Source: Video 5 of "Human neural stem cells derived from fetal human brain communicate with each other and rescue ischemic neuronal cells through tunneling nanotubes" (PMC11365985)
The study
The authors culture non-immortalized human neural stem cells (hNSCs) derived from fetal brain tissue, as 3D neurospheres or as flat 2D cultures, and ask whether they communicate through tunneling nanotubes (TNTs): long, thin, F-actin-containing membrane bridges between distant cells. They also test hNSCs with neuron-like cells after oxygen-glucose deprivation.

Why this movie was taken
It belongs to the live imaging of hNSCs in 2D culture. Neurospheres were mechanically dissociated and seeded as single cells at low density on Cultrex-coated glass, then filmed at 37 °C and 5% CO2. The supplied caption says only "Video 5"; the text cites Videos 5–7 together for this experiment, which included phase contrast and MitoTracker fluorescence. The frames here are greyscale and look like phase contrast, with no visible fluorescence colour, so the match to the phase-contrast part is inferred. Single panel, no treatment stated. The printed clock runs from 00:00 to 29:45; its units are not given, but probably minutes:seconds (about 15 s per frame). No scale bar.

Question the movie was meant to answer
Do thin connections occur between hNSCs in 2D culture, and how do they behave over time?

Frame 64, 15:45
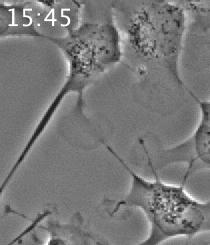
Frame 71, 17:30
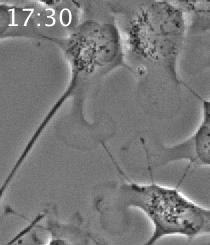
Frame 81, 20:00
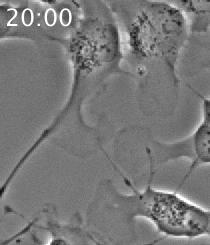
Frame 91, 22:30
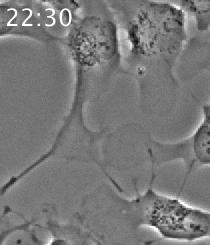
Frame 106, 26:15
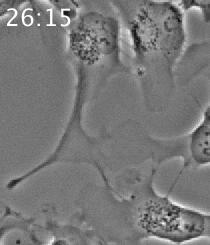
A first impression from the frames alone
The bridge appears to pull off a mitochondria-bearing piece of the lower cell, like trogocytosis. Seen: the lower cell's corner draws into a dark ridge in line with the bridge (about 13:45-17:00). The ridge shortens to a compact body, which splits by 18:30-19:30 into a swelling on the strand and a dot left at the margin. From about 20:45 the strand's end no longer sits on that dot, and the swelling thins into a rod nearer the upper cell. Per the notes, the companion MitoTracker recording shows signal in this swelling. Inference: the strand may belong to the upper cell and pinch off a membrane-wrapped fragment of its partner. That would move mitochondria without an open channel, unlike the usual tunneling-nanotube picture. Transport inside a continuous tube, or a strand owned by the lower cell, would look similar here.

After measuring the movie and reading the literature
Mitochondria leave a cell where its bridge roots
In one film of human neural stem cells, two mitochondria in turn left the same spot of one cell along the same thin bridge, each time where a dark body sat at the bridge's foot; whether a piece of membrane was torn off with them cannot be seen.

What cannot be tested comes first: no membrane label exists in this field, so neither the owner of the strand nor an open channel can be shown. Trogocytosis and tube transport both remain inference.

The phase sequence is real, once, in one cell pair. The lower cell's corner darkens into a ridge in line with the bridge, and at 18:30 separates into a body on the strand and a dot at the margin. The spacing then grows from 16 to 36 px, and the strand foot no longer sits on the dot. Full release is not shown: a thin foot still ends near the lower cell's spread sheet at the end.

The MitoTracker film shows a red rod outside the margin from 18:45. A control with parallel lines limits what follows. A strand between body and dot is darker than both flanks in 4 of 4 frames at 19:45-20:30, but in 0 of 4 frames at 18:45-19:30; red is above both flanks in only 4 of 7 frames. So a link existed after the split, but unbroken continuity through it is not established.

The first mitochondrion, which the paper's Fig. 4B arrows follow, helps. It too came out where a dark body sat at this foot. The body faded at 05:30-06:00 as the mitochondrion appeared outside. In 2 of 2 exits, then, a dark body precedes and the strand is briefly visible across the margin. After the first exit a bright gap returned although the bridge stayed for about 12 minutes more, so a gap alone does not mean cutting. Against my reading, the strand tip looked separate from that first body until under a minute before exit, which favours a strand from the upper cell, unless halo hid the link.

Later the second rod moves ahead of the dark strand body, while the earlier mitochondrion hardly moves. That favours motion inside the strand. In the one other field opened, acceptor dye reaches the donor's edge and a red rod separates there, but the acceptor already holds red and no donor fragment is seen.

Electron microscopy of neuronal nanotubes already shows mitochondrial bulges, open ends and a closed invaginated tip; removal of mitochondria-bearing lobes is known in worm germ cells. What is left as new is small: a second, unmarked exit and the shift of one bridge foot. I give ordinary movement along the strand about 50%, a retraction fibre 22%, fragment removal 18% and imaging effects 10%.

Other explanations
Rival 1, receiver-owned strand pinches off a membrane-wrapped fragment (about 18%). Test needed: two membrane colours; not possible here. For: ridge, split, gap; strands run from the upper cell over the lower cell's lamella at frame 1; strand tip seems free of the margin at frames 14-21, then meets the dark body; no link measurable at frames 76-79; in the other field the bridge carries acceptor DiO to the donor margin. Against: link visible at frames 80-83, after the split; the first exit left the bridge attached; in Video 8 the acceptor already has red at frame 1 and no donor fragment is seen.

Rival 2, lower-cell retraction fibre with its own mitochondria moving outward (about 22%). For: the lower cell retreats and its other processes thin and snap; 2 of 2 mitochondria come from it. Against: the apparent free tip at frames 14-21; the strand stays with the upper sheet after the foot shifts.

Rival 3, halo, projection or channel misregistration joins or separates unrelated objects (about 10%). For: halo swings alone produce gaps; flank control fails at frames 76-79; edges uncertain by 2-5 px. Against: ordered series in both channels without drift.

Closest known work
Nearest: PMC11365985 (source, opened): same field, cell and bridge, first mitochondrion reported. Left as new: only a second exit, the dark body at the foot in 2 of 2 exits, and one foot shift.
PMC6341166 (opened): neuronal-cell nanotubes by EM; mitochondria bulge the tube; open ends and a closed invaginated tip; pinched-off packets suggested. Fixed cells, no live sequence.
PMC9536838 (opened): worm germ-cell lobes full of mitochondria cannibalized by neighbours; the first reader's idea, shown with labels in another system.
PMC5964317 (opened): microglia trogocytose axon and bouton pieces of about 250 nm; no nanotube.
PMC10195781 (opened): mitochondria moving between neuronal and microglial cell lines through nanotubes; no pull-off in the passages read.
PMC12226421 (abstract only): mitochondria-bearing migrasomes taken up by recipients; related to rival 2.

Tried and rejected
My first statements that the rod was continuous with the cell from frame 76, and that the first exit lacked a dark body, are withdrawn: the flank control and the first-exit profile went against them. Kymograph on one fixed line: the strand leaves the line. Automatic red segmentation fails at frames 78-82. Darkness conservation: not mass. DiO ownership in Video 8: weak along the bridge, and the acceptor already has red. Ten literature searches gave no matching live sequence among titles and abstracts (32 are those made; eight in all).

